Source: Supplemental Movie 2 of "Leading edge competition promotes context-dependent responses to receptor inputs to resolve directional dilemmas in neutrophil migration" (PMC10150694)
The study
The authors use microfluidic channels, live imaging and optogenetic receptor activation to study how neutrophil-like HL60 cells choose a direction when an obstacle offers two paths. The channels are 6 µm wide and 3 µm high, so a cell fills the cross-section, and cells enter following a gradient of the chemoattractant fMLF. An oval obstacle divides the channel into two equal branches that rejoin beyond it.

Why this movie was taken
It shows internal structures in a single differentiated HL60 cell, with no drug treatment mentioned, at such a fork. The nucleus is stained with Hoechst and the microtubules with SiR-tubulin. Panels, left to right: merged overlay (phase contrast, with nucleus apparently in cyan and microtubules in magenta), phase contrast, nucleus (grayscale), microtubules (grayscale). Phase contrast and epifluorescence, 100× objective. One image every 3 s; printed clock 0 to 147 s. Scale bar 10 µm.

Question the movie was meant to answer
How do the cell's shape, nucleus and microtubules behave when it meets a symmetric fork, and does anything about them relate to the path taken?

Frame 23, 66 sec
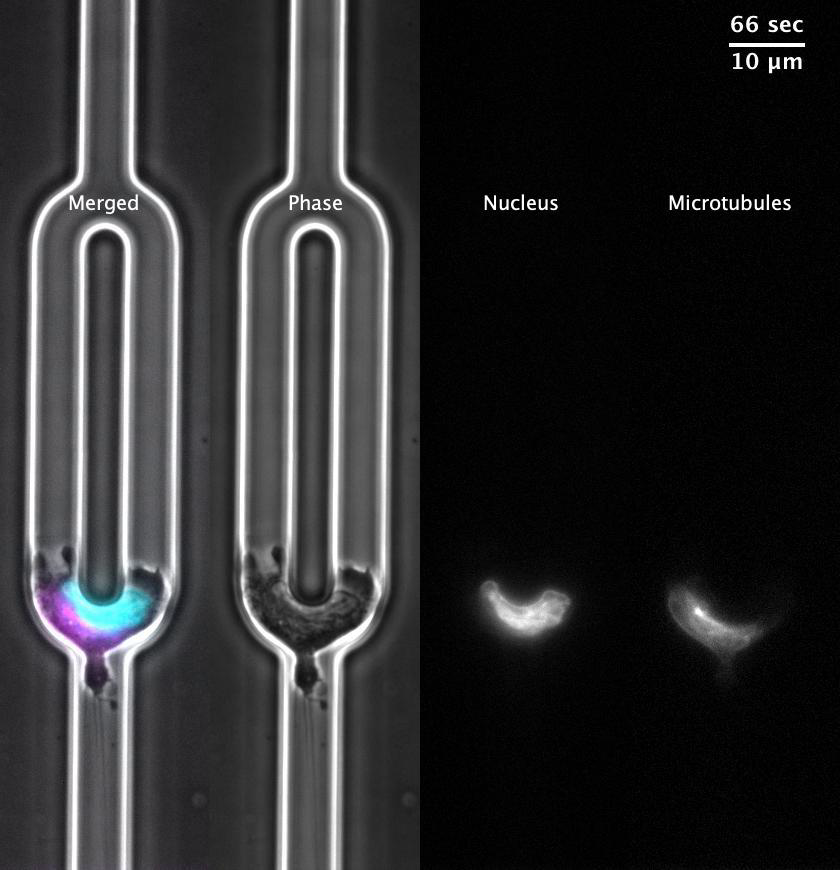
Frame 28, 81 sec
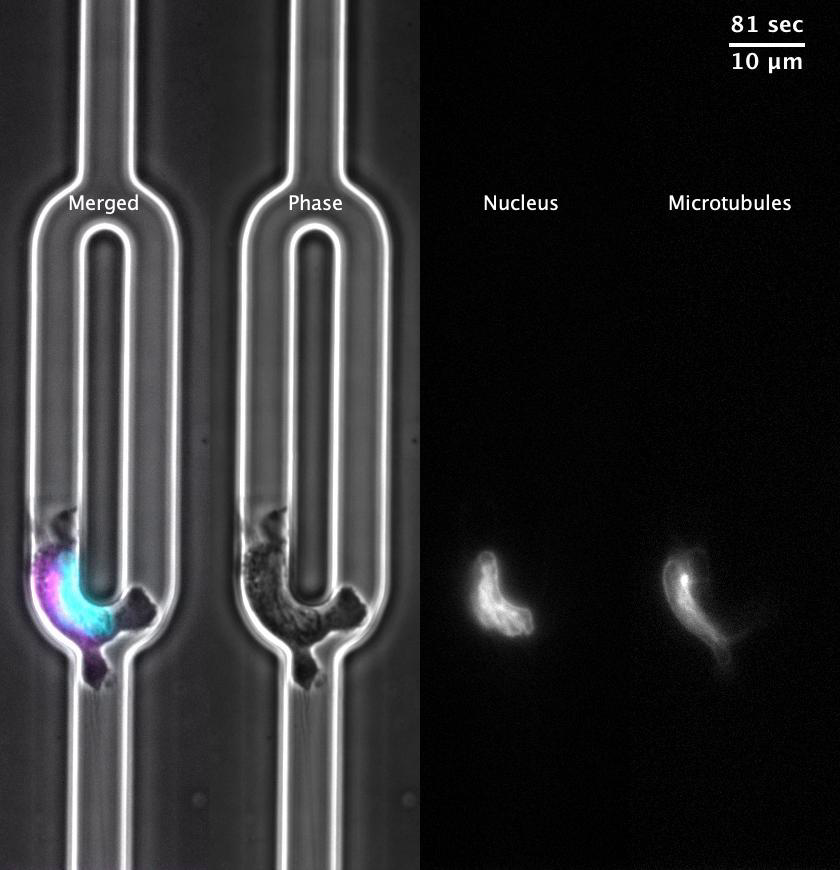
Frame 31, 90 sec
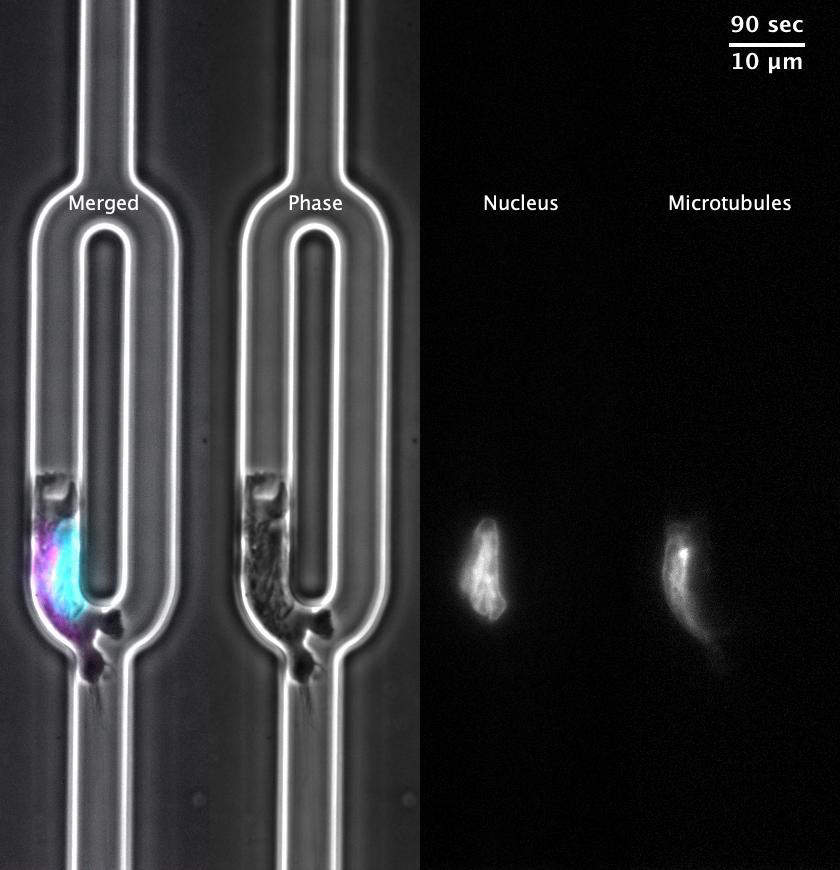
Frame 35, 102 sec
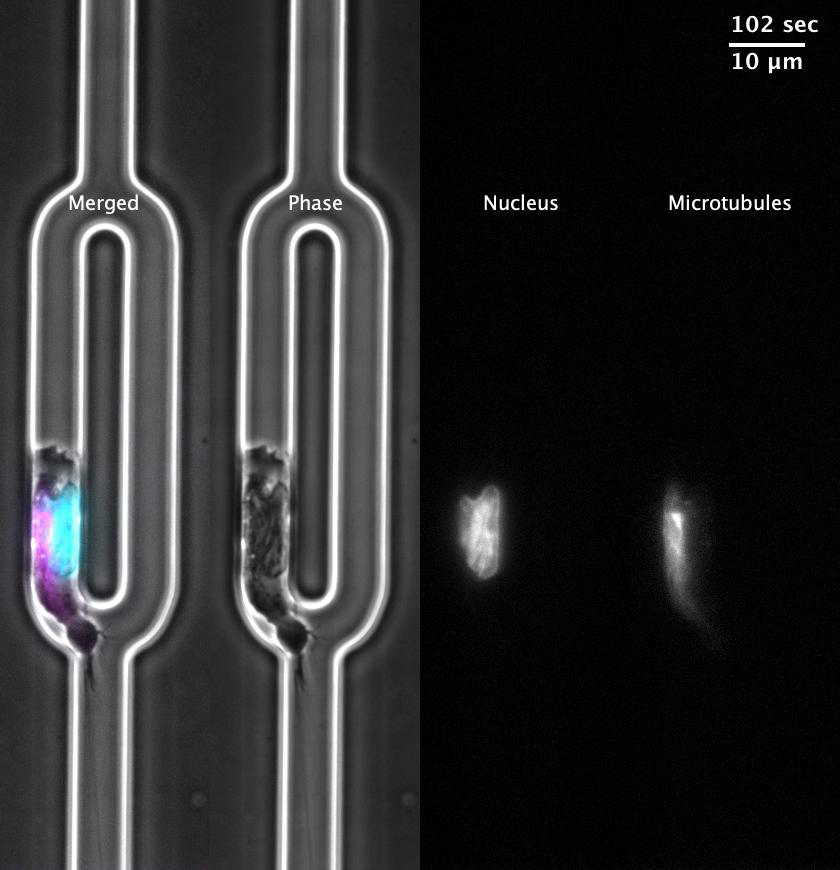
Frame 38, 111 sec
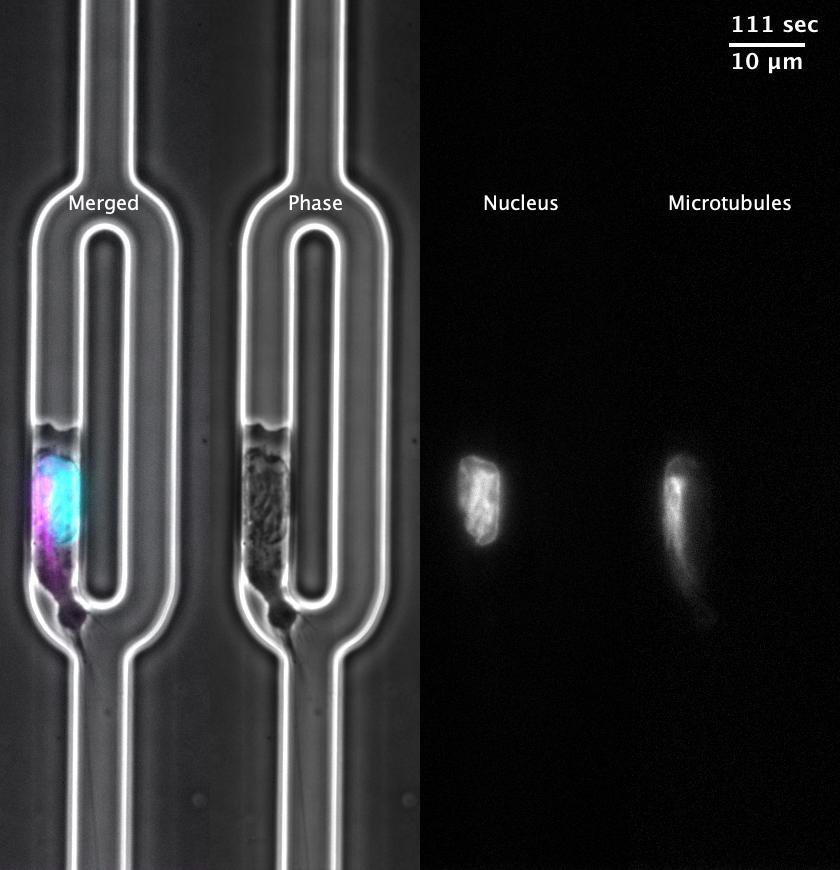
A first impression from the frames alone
The cell temporarily has two rears, and the original one pauses while the losing arm retracts. While the right arm thins to a neck and knob (about 75-99 s), the original tail barely advances. Once that arm is absorbed at about 102 s, the tail moves again at close to the front's speed. The hand-off suggests rears as well as fronts compete, through a limited pool of active myosin or because tension is borne by one retracting arm at a time. Myosin is unlabelled here, so contraction is inferred from shape and motion. The tail might instead have been held by its anchored fibres.

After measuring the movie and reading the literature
Tail stalls while the losing arm retracts
In all four neutrophil-like cells where tail speed could be measured at a fork, the original tail slowed before the losing arm began to retract quickly, and in three of them it nearly stopped and later restarted; why it does so was not tested.

A polarized neutrophil-like cell drags a small tail, the uropod. At a fork it splits into two arms, and the arm that loses must also retract. The first reader saw the original tail wait while that arm retracted and suggested that rears compete. The deciding tests, cutting one rear or measuring myosin and speed at both rears of one cell, could not be made here. What follows is motion and timing, not cause.

The pause is real. In this movie the tail knob moves at 21.9 um/min before the stall, 4-5 um/min from 60 to 90 s, and about 20 um/min afterwards. Tail speed could be measured in four of the six cells viewed. All four slow before the losing arm retracts quickly. Three (S2, S5, S8) nearly stop and restart; the nocodazole-treated cell only slows to about a third, and its restart was not measured.

The order argues against a simple hand-off. In this movie the tail has lost nearly half its speed at 57 s, when the losing tip is only stationary, and at 90-93 s it is moving again while that arm still retracts. Slowing coincides with the body leaving the stem and wrapping round the obstacle. I infer that a tail hanging from a body held at the fork gets little pull until the body slides into one branch. The paper's measured stretching fits this (Fig 4D).

Several results go the other way. In three of four cells the losing arm had already stopped extending before or as the tail slowed. In two cells the rear is at zero or drifts slightly backward exactly while the arm collapses, and in one of these it restarts only as the arm vanishes. That same cell stalls a second time with almost no arm left, which neither idea explains.

Myosin could be viewed in one cell, Movie S1. Relative to actin it halves in the tail region while rising in the losing arm, as the paper's scheme draws (Fig 6iv). But it rises at first in the winning arm as well, the region's contents change, and tail speed was not measured there. This is redistribution, not proof of a limited pool. Fibres are a weaker candidate, since similar ones trail the tail when it moves fast.

The paper shows the pause in stills of this movie (Fig 1D) but, in the passages and Figs 1, 4, 5 and 6 that I opened, does not measure or discuss it. Figs 2-3 and the supplementary pictures were not opened. The nearest other paper opened concerns retracting protrusions in dendritic cells. New here is only the measured stall and its timing; rear competition stays possible at roughly one in five.

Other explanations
1. Rears compete for limited active myosin (about 20%). Needs myosin and speed at both rears of one cell: not available. For: in 1 of 1 myosin-labelled cell (S1), MRLC/actin in the tail region falls from 1.19 (33-36 s) to 0.58 (72 s) and rises in the losing arm from 0.29 (30-33 s) to 0.64 (69 s) (images), so the reader's refuter of myosin staying high is not met; and rear speed is lowest during arm collapse in S5 and S8. Against: the winning arm rises too (0.34 to 0.47) and equals or exceeds the loser until about 51 s; the fixed tail region loses the tail and gains cell base; total MRLC signal falls about a fifth by 66 s; S2 shows both rears moving at 90-96 s. 
2. Tail held by anchored fibres (about 10%). Fibres trail the knob during the stall, but similar ones trail it while it moves about 20 um/min before and after. Drag is not excluded; S4's tether is the extreme. 
3. Mixture or cause not considered (about 10%), suggested by S5's second stall. 
4. Microtubule control (under 5%): 1 nocodazole cell still slows, though it does not fully stop. 
5. Tracking artefact (under 3%): the knob is visible in every frame.

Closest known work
Nearest, opened: PMC10150694 (source): two rears drawn together, with paler tail myosin, and cell stretching measured. Left as new: the measured stall and restart of the original tail and its timing against arm retraction. PMC7265309 (passages opened): dendritic cells retract losing protrusions by RhoA/myosin triggered by local microtubule loss, with Lfc in trailing edges and retracting protrusions; no tail pause in the passages read. Not opened, abstracts only: PMC12757058 (branched macrophages and endothelial cells, seesaw competition of protrusions); PMC8595366 (HL60 rear refractory to inputs through myosin II, straight channels); PMC6863396 (membrane tension controls rear retraction).

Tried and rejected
Background-subtracted phase segmentation failed on wall halos. Winning-front tracing before 87 s was too noisy for a volume balance. S1 tail tracing failed and the corrected script errored, so neither S1 tail speed nor S4 knob speed is claimed. The S4 colour mask drops the tether. Withdrawn from my first draft: both S2 rears at 20 um/min at 96-99 s, because the arm trace meets the tail there; and any claim that S3 shows a full stall and restart. Strict one-rear-at-a-time is contradicted in S2 only, for about 6 s.

